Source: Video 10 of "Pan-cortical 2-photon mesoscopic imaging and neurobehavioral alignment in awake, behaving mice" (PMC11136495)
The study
The authors build headposts, curved cranial windows and mounts for a 2-photon mesoscope, to record single neurons across much of mouse cortex while filming head-fixed mice on a running wheel.

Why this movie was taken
It is an example session from the side mount (head rotated 22.5 degrees), in a spontaneously behaving mouse. Excitatory neurons express the calcium sensor GCaMP6s (brighter when calcium rises). It opens with the headpost, window, coloured Allen atlas outlines and imaged field. Then, left: full field of right cortex, 5 x 4.62 mm, 5 µm per pixel, anterior at top, midline at left edge, auditory cortex at bottom right; thin black lines are seams between scan strips. Centre top: enlargement of the dashed box. Centre bottom: camera view of the mouse from the right. Right: neural activity sorted by Rastermap, PC1 and PC2 (blue/purple low, green intermediate, yellow high), above walk speed (red), whisker motion energy (blue) and pupil diameter (grey). Red arrowheads are the authors' time marks. About 100 s, imaged at 3.06 Hz, 3-frame running average, played at 3x.

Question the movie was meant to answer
How, if at all, does neural activity across dorsal and lateral cortex relate to the mouse's spontaneous movements and pupil size?

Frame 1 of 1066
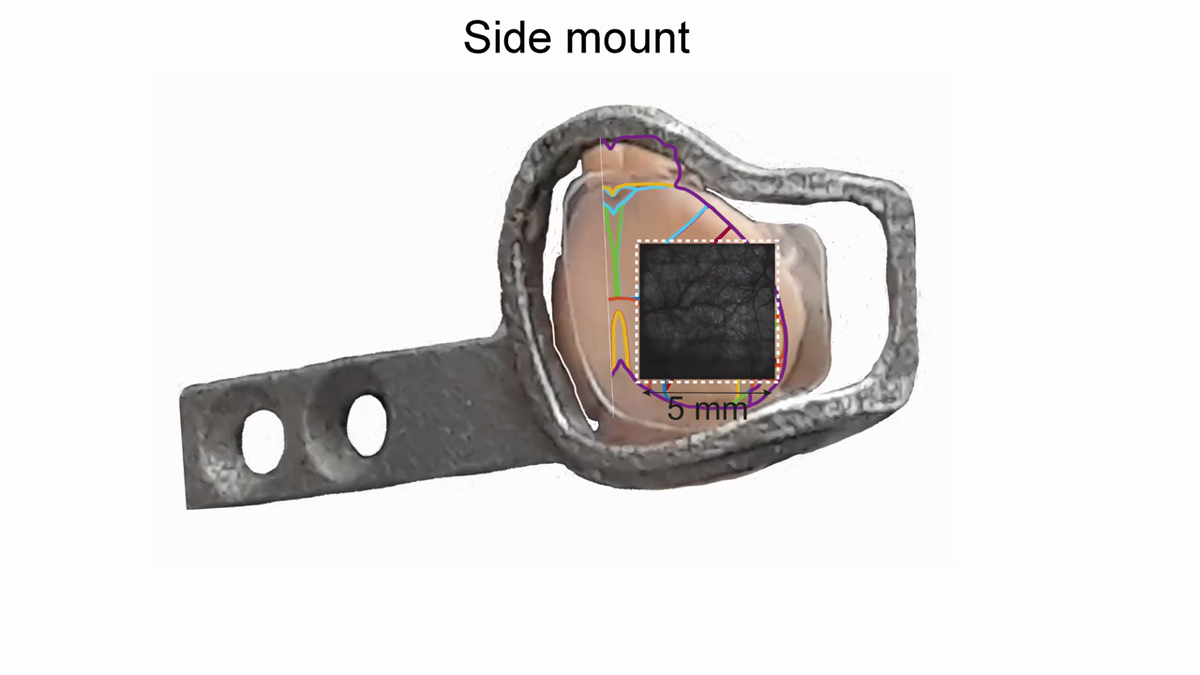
The system is the right cortical hemisphere of an awake mouse, a sheet of excitatory neurons linked to one another, to the thalamus and to brainstem and basal forebrain arousal centres. When these neurons fire, calcium enters through voltage-gated channels and GCaMP6s brightens. The sensor decays over roughly a second, so it will report bursts and sustained firing better than single spikes.

In other mouse studies, whisking and running come with widespread cortical activity, driven by motor feedback, sensory return from the whiskers and body, and release of noradrenaline and acetylcholine. Pupil diameter partly tracks that arousal. The experiment asks whether neurons across dorsal and lateral cortex follow these states together, or whether separate groups follow different movements.

Here the imaged field is laid over the atlas outlines, reaching from near the midline to the lateral edge of cortex, so somatosensory, visual and auditory territory can probably be sampled at once. Surface vessels branch across it as dark lines, because blood lacks GCaMP and absorbs light, while the tissue between them glows faintly with fine speckle, consistent with labelled neurons. This is a single orienting image without behavioural traces, so whether the mouse is resting or aroused cannot yet be told.

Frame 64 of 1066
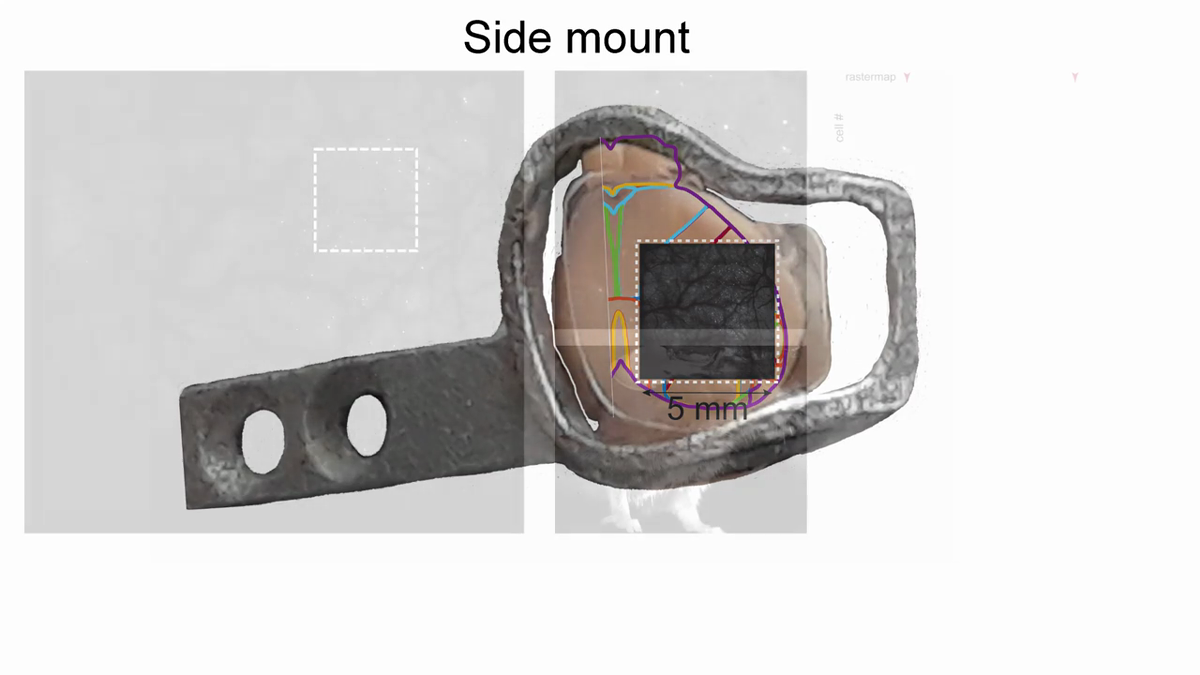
The cortex shows no measurable response over this interval: a single still of the recording starts to fade in over the orienting image, so the overall change in brightness is not a calcium signal.

The first functional detail is just emerging. A few pinpoint bright spots are scattered through the faint cortical field, including inside and posterior to the dashed box, and the enlargement shows some too. At 5 µm per pixel a cortical cell body of 10–15 µm covers only two or three pixels, so these spots are probably single excitatory neurons with raised calcium, set against many dimmer neighbours. Sparse firing of this kind is common in superficial cortex in other recordings, although constantly bright cells that overexpress GCaMP6s would look the same in one image. Only flicker in the running recording can decide.

The mouse's limbs are partly visible, but no behavioural trace is readable, so its arousal state remains unknown.

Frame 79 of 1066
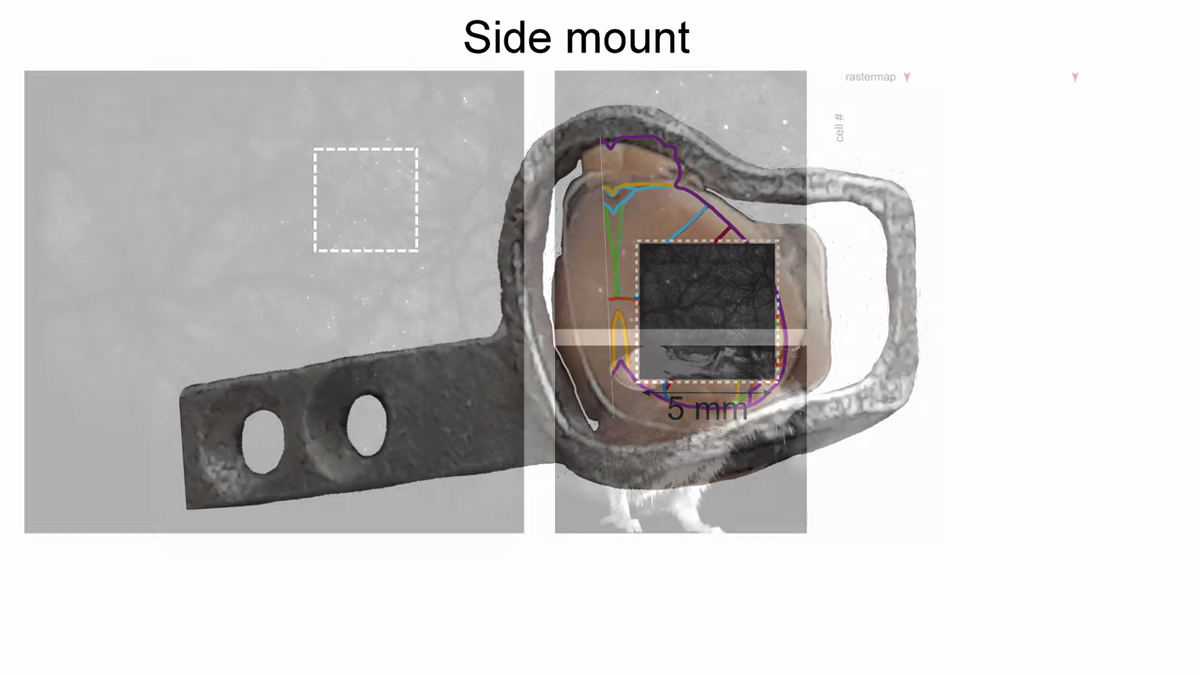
The cortex cannot show activity here: what replaces the orienting image is one held still of the recording, and the field darkens evenly as it fades in. The mouse's unchanged limbs come from a still as well, so they do not show that it is standing still.

What becomes clearer is the tissue itself. Branching surface vessels shadow the labelled neurons beneath them, and between the branches lies a diffuse glow, probably neuropil, the mesh of dendrites and axons whose pooled GCaMP6s signal surrounds the cell bodies.

Pinpoint spots inside and posterior to the dashed box are about the size of a cell body, which fits single neurons. Their persistence shows neither sustained firing nor a lack of it, because a held image repeats every bright point, detector noise included. Fewer spots stand out medially, which could reflect sparser firing, uneven expression, or a focal plane cutting the curved cortex at different depths.

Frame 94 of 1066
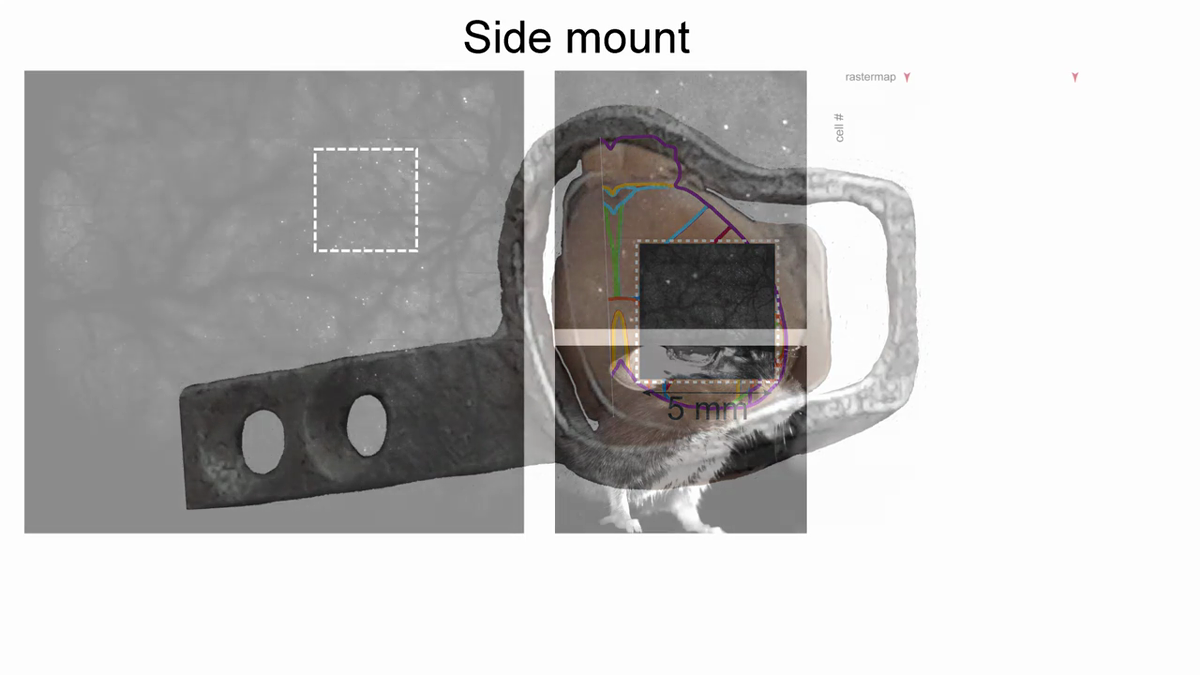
The cortex still shows no calcium event, and none could appear, because the still of the recording is only gaining contrast. The same pinpoint cells stay lit, inside the dashed box and posterior to it. The mouse's stance is likewise one moment, and the whisker, pupil and running traces needed to judge its arousal are not yet shown.

The emerging anatomy shows that the baseline glow is uneven. A diffuse patch near the midline is brighter than its surroundings but contains few distinct cell bodies, whereas the tissue posterior to the box has both glow and many bright points. The medial patch is probably neuropil or out-of-focus labelled cells, with the focal plane crossing a different depth there or expression being stronger. One still cannot tell such a patch from a locally active area, so later activity should be judged by each cell's change from its own baseline.

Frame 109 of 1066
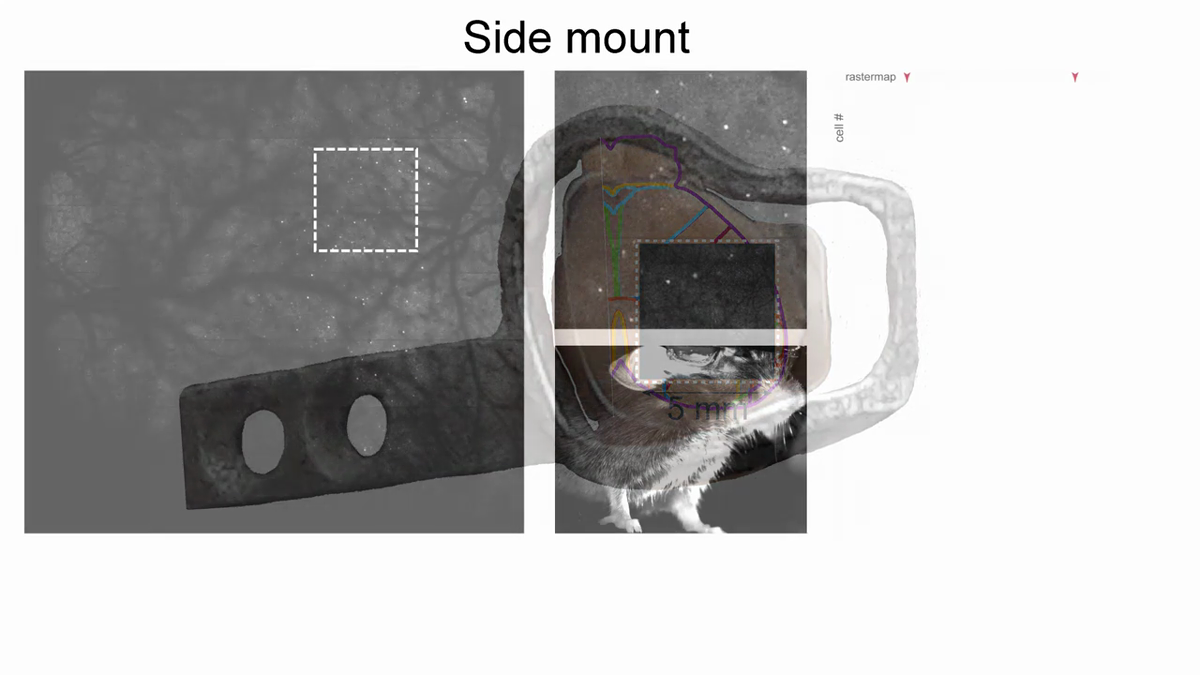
The cortex still offers no calcium signal to read, because the same still keeps fading in. The pinpoint neurons, inside the box and posterior to it, gain contrast together with the vessels, as expected of a fade; shared firing would have brightened the cells while leaving the vessel shadows dark. The mouse's stance is part of that still, so whether it is resting cannot be said.

The anatomy now says more about depth. Broad, soft-edged vessel shadows cross much of the field, probably pial vessels lying above the focal plane and blocking light to and from the neurons below. The bright medial patch instead contains fine, sharper dark lines, which weakens my earlier suggestion of out-of-focus cells there. The plane probably cuts that part of the curved cortex nearer the surface, through neuropil-rich tissue with few cell bodies. Few bright cells there therefore need not mean that medial cortex is quieter.

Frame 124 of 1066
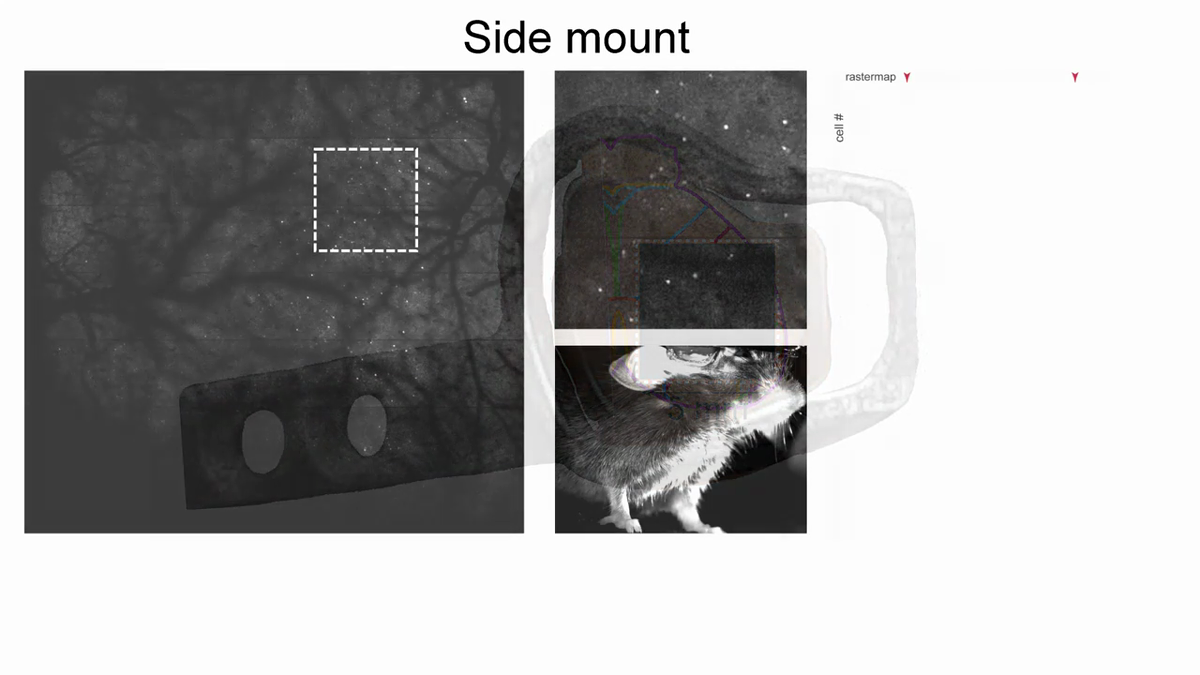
The cortex is still shown as one held moment, so neither a shared burst nor individual flicker could be seen; the same pinpoint neurons, inside the box and posterior to it, only gain contrast with the vessels.

The vascular layout is now clearer. Broad dark branches converge on a thick trunk toward the midline, probably veins draining to the sagittal sinus, while a finer, denser tree spreads over lateral cortex, perhaps including middle cerebral artery branches. Flow direction is not visible, so these identities are guesses. They matter because in other awake mice locomotion dilates cortical arteries (PMC7556878); a wider vessel would shade nearby neurons and mimic a fall in calcium.

The mouse's head and trunk are now visible above its planted forelimbs. A planted stance in one image is compatible with standing, but it cannot rule out movement, and whisker or pupil state cannot be judged yet.

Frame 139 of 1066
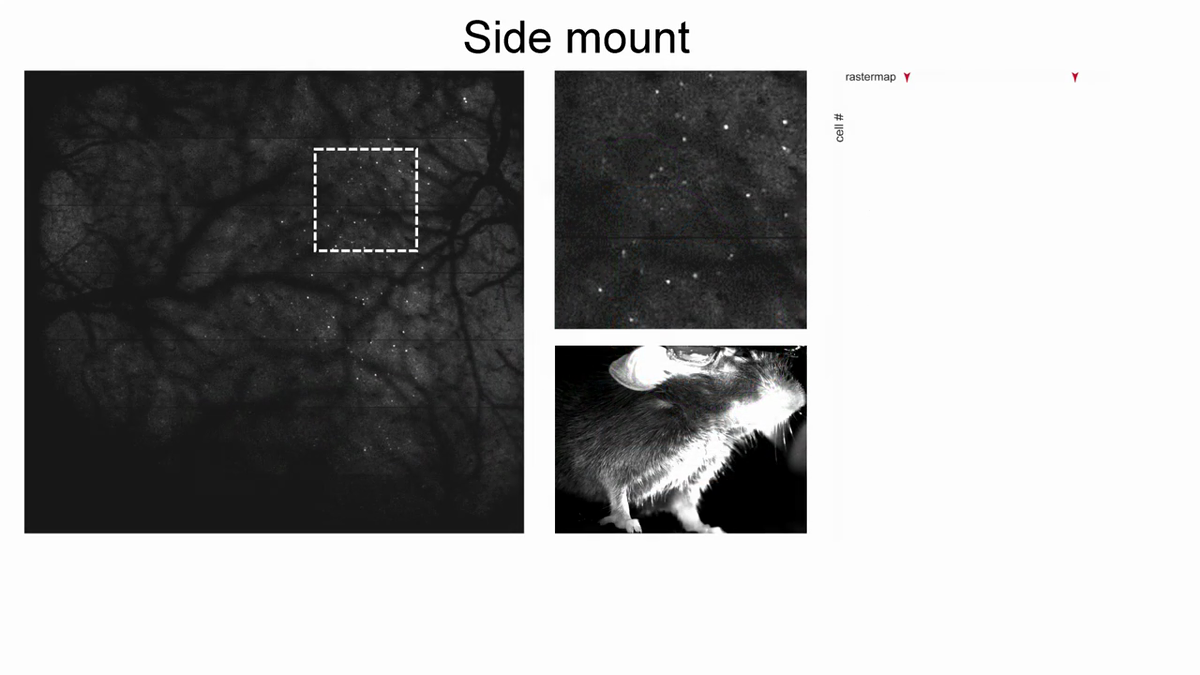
The cortex is now visible without the orienting image, and it looks like a mostly dim population with a few bright neurons. It is still a single held image, so no cell could be seen switching on or off. The enlargement covers about 1 mm of cortex on each side and shows roughly two dozen distinct bright cells. From published cell densities, a plane this size in superficial cortex should cross more than a thousand neurons. Most are therefore probably near resting calcium, where GCaMP6s is dim, or weakly labelled. The bright minority may be firing or may simply express more sensor.

The posterior margin, especially medially, falls almost to black. Such a smooth loss of both cells and neuropil probably means the plane leaves the labelled tissue or light is lost there, not that those neurons are silent.

The lateral vessels also join a thick anterior trunk, so my description of that tree as finer was too simple. The mouse's stance is one moment too, and its arousal remains unmeasured.

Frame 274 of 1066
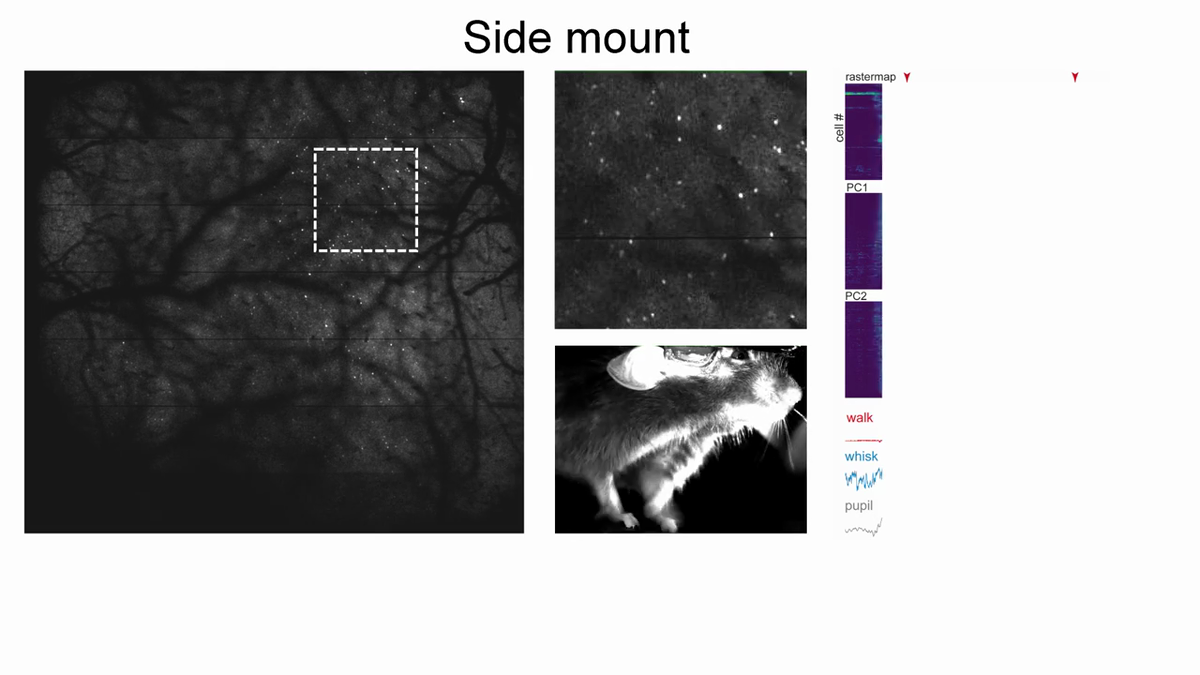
Cortex moves from sparse firing into a broad activation, as the mouse goes from standing still to shifting its body. For most of the interval the PC1 and PC2 sortings stay low, while one narrow Rastermap band is bright, perhaps a group active in quiet wakefulness. The mouse then moves its forelimbs and trunk, activity rises across many rows, and the quiet band begins to fade with that rise. In the field the glow between vessels climbs most in anteromedial cortex, probably limb motor and somatosensory areas, and across posterior and posterolateral cortex; it climbs only about a third as much in the dashed box and at the far lateral edge.

Whisker motion and the pupil climb at about the same time, while the walk trace is still flat. The camera already shows forelimbs lifting, and the panels agree in time only to within a couple of seconds, so whether activation precedes the first steps or follows them cannot be settled. Moderate whisking during the earlier stance, with the body still, brought little activity, suggesting that body movement or arousal adds something. Noradrenaline, acetylcholine and motor feedback could all contribute.

Some cells bright at first have dimmed and others appeared. The imaged tissue keeps its place to within a few micrometres, so these are probably real calcium changes, though a small depth shift is not excluded.

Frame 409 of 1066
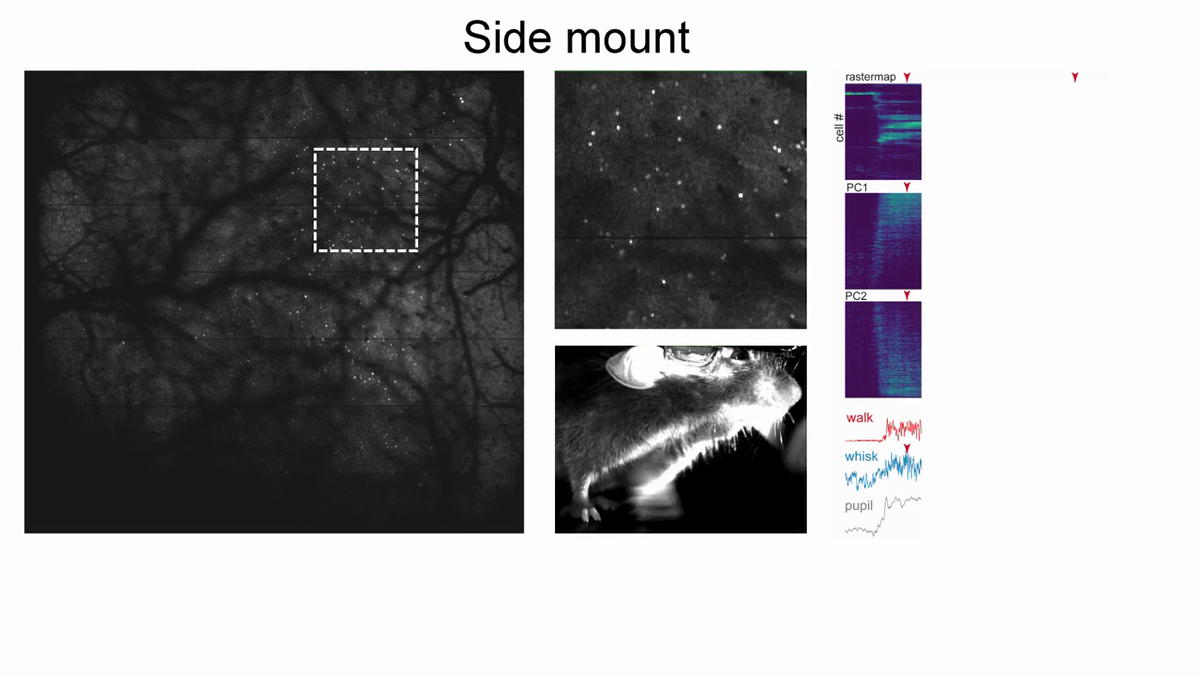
Cortex settles into a sustained running state in which different neuron groups diverge. The mouse starts stepping and keeps walking, its pupil climbs quickly and stays large, and whisking remains high. In the Rastermap several middle bands switch on, many rows stay low, and the quiet-stance band fades almost completely. This is selective recruitment with some suppression rather than uniform excitation, and the enlargement agrees: individual cells change, but most of the field stays dim.

The middle bands do not share one time course. One peaks within the first few seconds and then loses nearly half its signal while walking continues; its neighbour builds for roughly ten seconds and is strongest late. Middle PC1 rows also respond early and weaken, while the upper ones persist. The early groups may track the transition into running and the slow one the ongoing state, because a ramp of ten seconds is far slower than GCaMP6s itself. In the field, too, the first surge in posterior cortex relaxes to about half while central cortex holds more of its rise.

Lasting noradrenaline and acetylcholine release, motor feedback and limb or whisker input could all contribute. In other mice, cholinergic axons stay active through sustained pupil dilation in locomotion, whereas noradrenergic axons follow its rapid dilations (PMC5105162).

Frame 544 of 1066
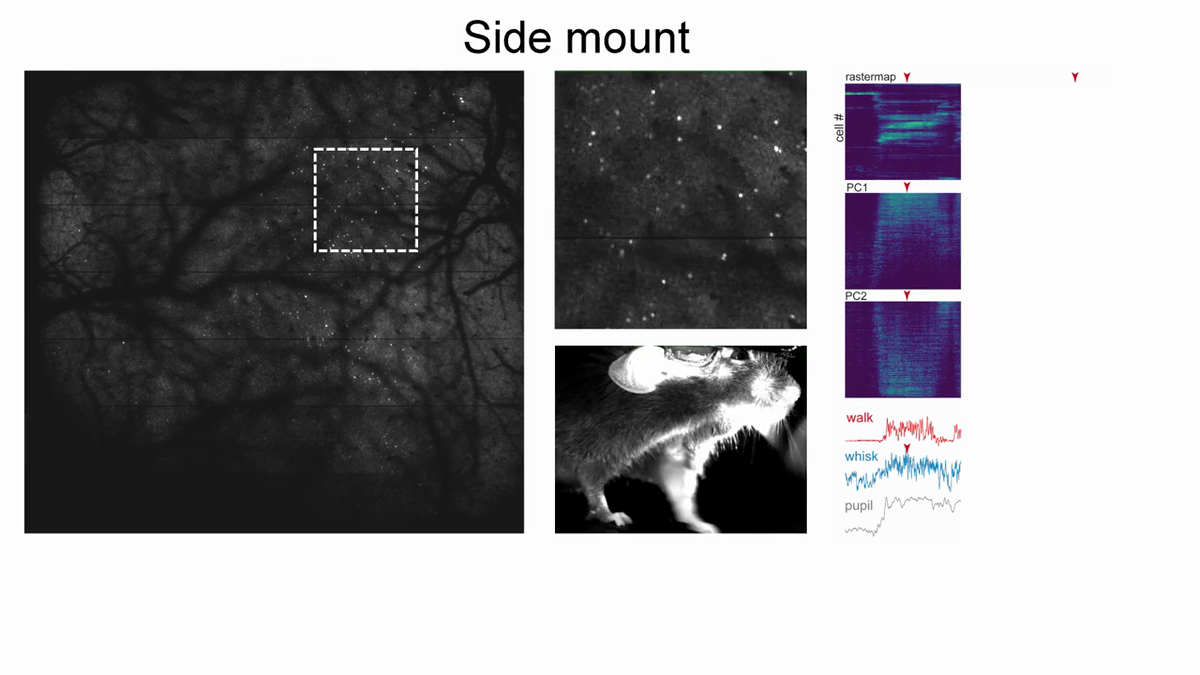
Cortex partly leaves the running state while the mouse stays aroused. As walking slows to a stop the middle Rastermap bands collapse, including the slow one that had held through the walk; the lower PC2 rows drop to almost nothing and upper PC1 rows to about half. Whisking outlasts the walk by roughly four seconds, apart from one brief dip, and most of this fall happens while the mouse is still whisking strongly. These neurons therefore follow locomotion or its limb feedback more closely than whisking here. The pupil also stays large, with only partial dips, so its size does not predict the fall, although slow constriction could mask a link.

The pause is not a return to the first quiet state. As the lower PC2 rows dim the upper ones brighten, joined by a few upper Rastermap rows and by a group at the bottom of the Rastermap that was silent at rest. The upper PC2 rows were also active around the first onset, so they may mark transitions or arousal without running. When whisking finally drops, these upper rows weaken too, and the glow across the field falls close to its resting level.

The narrow band active at rest does not return, which suggests that it needs low arousal rather than mere stillness. Walking resumes at the end, too recently for slow GCaMP6s to show the full response.

